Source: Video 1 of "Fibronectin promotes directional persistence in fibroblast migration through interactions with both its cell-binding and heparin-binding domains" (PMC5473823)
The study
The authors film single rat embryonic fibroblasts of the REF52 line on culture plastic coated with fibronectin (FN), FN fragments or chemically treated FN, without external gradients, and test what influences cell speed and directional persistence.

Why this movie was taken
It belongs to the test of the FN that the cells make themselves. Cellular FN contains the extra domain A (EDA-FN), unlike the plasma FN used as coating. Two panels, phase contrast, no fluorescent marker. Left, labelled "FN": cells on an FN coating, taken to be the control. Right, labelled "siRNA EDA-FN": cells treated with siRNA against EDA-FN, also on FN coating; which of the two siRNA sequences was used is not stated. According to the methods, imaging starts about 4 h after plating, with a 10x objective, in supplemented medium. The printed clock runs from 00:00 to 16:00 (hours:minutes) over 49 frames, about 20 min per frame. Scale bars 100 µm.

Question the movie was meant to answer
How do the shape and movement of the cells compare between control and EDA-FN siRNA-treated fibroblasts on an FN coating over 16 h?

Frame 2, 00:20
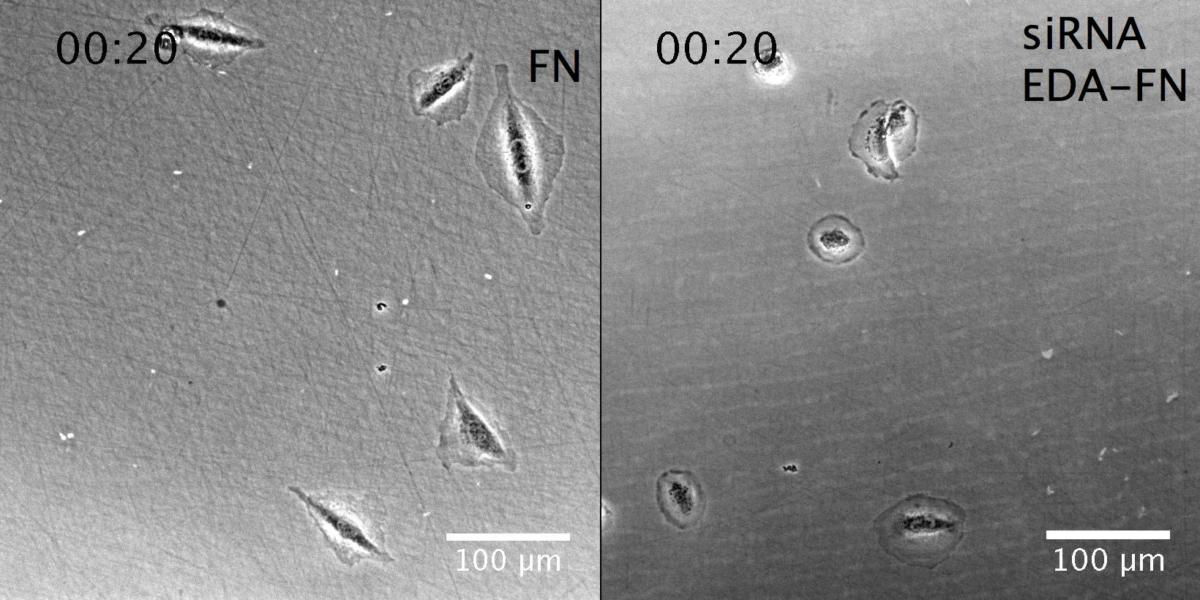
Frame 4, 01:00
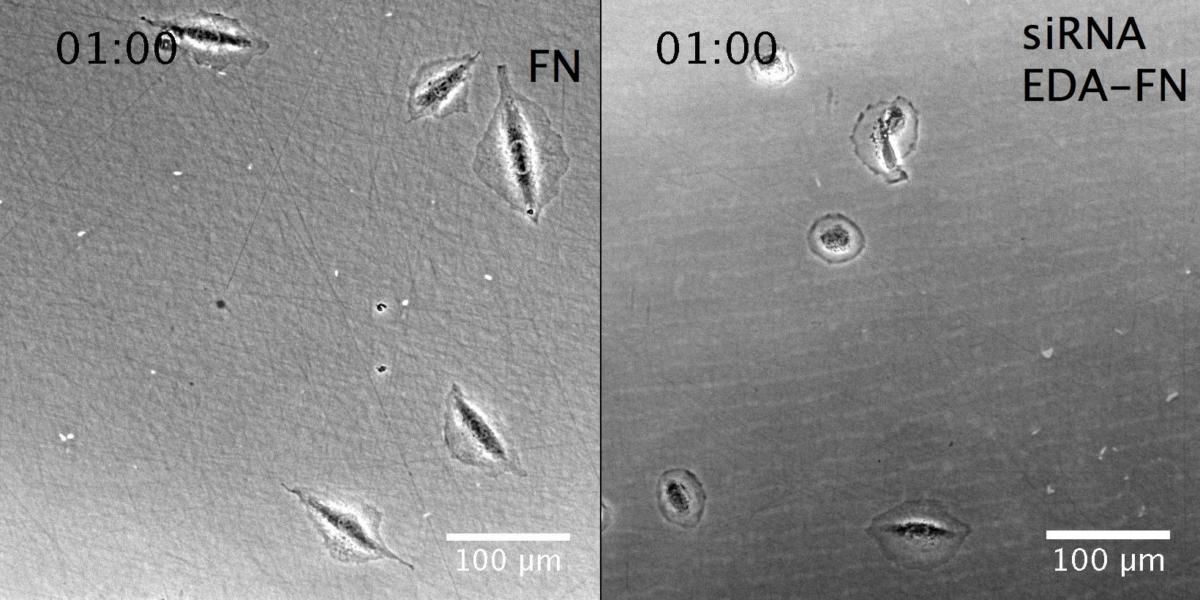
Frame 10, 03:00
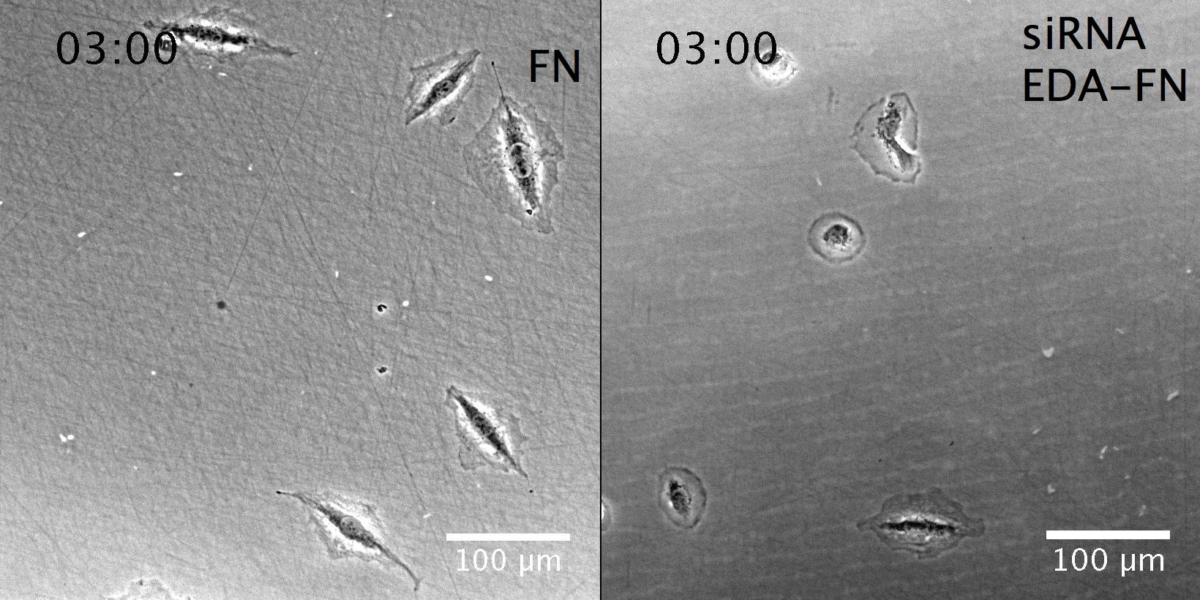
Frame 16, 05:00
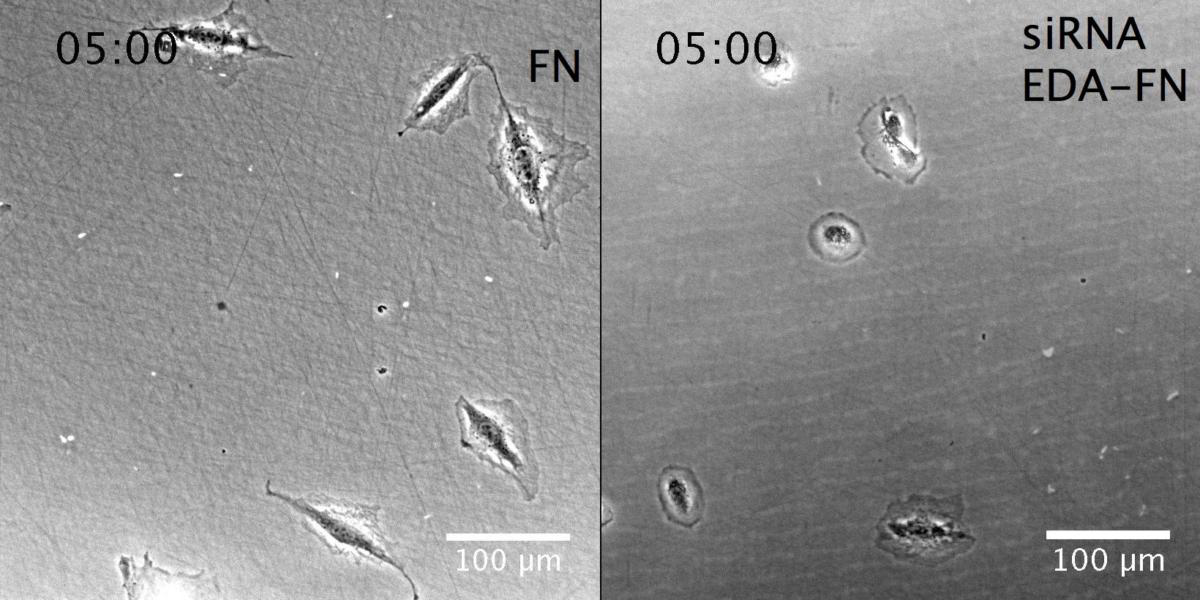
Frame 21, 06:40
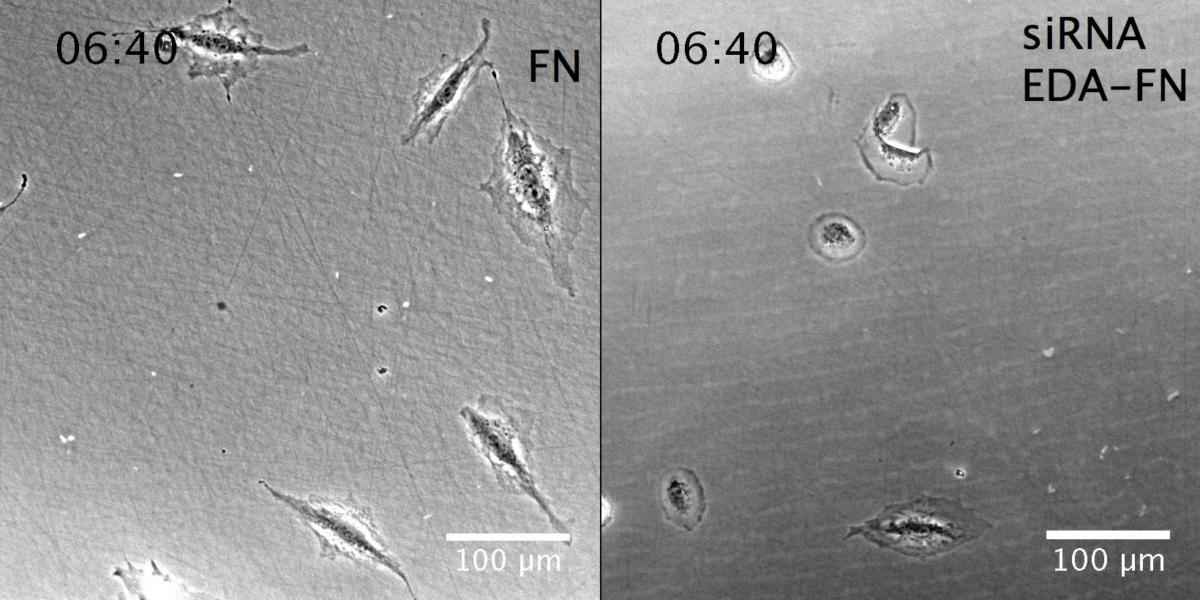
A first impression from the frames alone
The winning protrusions re-grow over the cell's own earlier footprint, and the shed speck is no longer seen once reached. Seen: the triangular cell's lower tail shrinks to a thread by 02:40, leaving a dark speck beyond its tip. The speck stays in place to 03:20. At 04:20 the lower lamella reaches that spot, the speck is no longer distinguishable, and this end continues outward to become the leading taper by 06:20. The large spindle does something similar: its lower end thins to a knobbed thread at about 04:00, respreads over the same line by 05:00, then passes it at 05:20 and later. The notes treat retraction and advance as separate episodes. Established: fibroblasts deposit fibronectin and leave adhesion remnants and retraction fibres. Inference: a failed protrusion may prime a track that favours the next one, which is the local matrix memory the EDA-FN experiment is about. Persisting internal polarity would give the same path.

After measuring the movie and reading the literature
Fibroblasts re-extend along their own retraction threads
In two fibroblasts one end shrinks to a thin beaded thread and then spreads again along it, which looks like ordinary back-and-forth edge movement; the film cannot show that the old track chose the new direction.

What cannot be tested comes first. The film has no fibronectin or membrane label, no cut threads and few cells, so it cannot say whether an old track causes the next protrusion.

What is seen holds in both cells that the reader named. In the formerly triangular cell a fixed dark spot lies beyond the tip in frames 9-11. A thin tail reaches it at 03:40, two frames earlier than reported, withdraws at 04:00, and a lamella covers the place from 04:20. The spindle shows beads on a thread at 04:00 and respreading along that line by 05:00, though its outer bead is lost beforehand. Debris excludes drift.

"Shed" is doubtful. A thread joins tip and speck in frames 9 and 10; in frame 11 the test is inconclusive. By contrast, when the spindle's upper tail releases between frames 28 and 30, a bead stays behind alone through frame 37. I infer that the speck was the bulb of a retraction fibre taken back into the cell.

Is it a winning track? Of eight beaded or knobbed ends that I picked out by eye, two became a travelling front. Re-entry is brief: 188 of 303 newly covered tip pixels in frame 14 were old ground, 10 of 104 in frame 15. The same cell also re-entered its left lobe and then abandoned it. Its axis alone predicts nearly the same path.

The wider measurements are mixed. Cells gain their own footprint more than its mirror image in four of four control cells, which fits memory. But the excess also appears in the reversed film: smaller than forward in three of four cells at short lag, larger in three of four at longer lag. It appears in both siRNA cells with usable ratios. Re-entered ground persisted better than new ground in one cell, worse in one, and alike in two. Reversal is a weak test. Together these say that a fluctuating edge is sufficient, and that memory is neither shown nor excluded.

The paper does not describe this behaviour, and its Discussion prefers an intracellular role for EDA-FN. Nearest in print are footprints that attract epithelial cells, exosome-trail following and respreading along retraction fibres. What remains here is two unlabelled examples: real, ordinary, and of low interest unless a labelled, thread-cutting experiment shows that the track, and not the axis, decides.

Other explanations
1. Deposited FN or adhesion residue primes the next protrusion (the reader's inference), alone or in part: about 15%. For: REF52 assemble EDA-FN streaks on FN (Fig. 6C, 7B); forward re-entry excess above. Against: no FN marker here and the plate is already FN-coated. The triangular cell's left lobe was covered (953-1010 px, frames 1 and 3), emptied to 151 px by frame 9, re-entered (976 px in frame 13), then abandoned (16 px in frame 17, 0 in frame 19), while the lower end won. Two-hour persistence of re-entered versus new ground: lower in the triangular cell (0.50 vs 0.81), equal in the spindle (0.71 vs 0.70), HIGHER in the upper cell (0.75 vs 0.44), equal in the bottom-left cell (0.68 vs 0.71): 1 for, 1 against, 2 neutral. In siRNA cells, registered on their own panel, the excess is also present: bottom 3.85 (reversed 4.42), top 1.86 (reversed 2.17) at short lag; the other two have zero mirror gains, so no usable ratio.

2. Mechanical guidance by the attached fibre, without matrix memory. A form of the best explanation, not exclusive of it; about even. For: tail and lamella follow the thread; daughters respread along retraction fibres. Against: axis predicts nearly the same path; tether unproven in frame 11.

3. Persisting polarity alone, thread incidental. Also a form of the best explanation; about a third. For: stable axis in the triangular cell. Against: not separable from 2 here.

4. Drift, focus change or duplicated frames: under 2% for the two events (fixed debris, changing frames).

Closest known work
Nearest: PMC8257581 (opened). MDCK, Caco2 and, more mildly, RPE1 leave FN/laminin footprints that favour visited ground. Same idea; differs in whole-cell trajectories on patterned substrates with conditioned-substrate controls. Left as new here: only two unlabelled fibroblast examples, no new mechanism.
PMC7190671 (opened): HT1080 extend protrusions toward and over exosome deposits, some on retraction fibres. Same geometry, labelled; other cell type.
PMC7614879 (opened): retraction fibres as memory of shape; respreading along them after mitosis. Same respreading; post-mitotic epithelial cells.
PMC4167701 (opened): in REF52 on FN, lamellipodia overrun filopodial shaft adhesions during protrusion-retraction cycles. Same cells and coating; seconds to minutes, spreading cells.
PMC4796868 (opened): same cell system, slower edge cycles on FN than on vitronectin.
PMC4435734 (opened): adhesive FN-exosome trails and protrusion stability; re-use not tested in the part read.

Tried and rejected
Re-entry odds depend on stratification: 0.98, 0.54, 1.71, 1.15 with cell ends pooled; 2.79, 2.14, 1.70, 1.22 with ends separated (intervals exclude 1 in the first two). Neither is used as evidence. In the mirror test the end zone of the spindle went the other way (0.071 footprint vs 0.150 mirror). Leaving out frames 9-15 lowers the triangular cell from 2.46 to 1.30 but raises the spindle to 6.64. The first siRNA ratios (31.5 and 113) used the control panel's drift correction and tiny denominators; they are withdrawn and replaced by a check. Spindle body-axis estimates were unstable (9-25 degrees) and are not used. The straight-line thread test was replaced by minimum-cost paths.

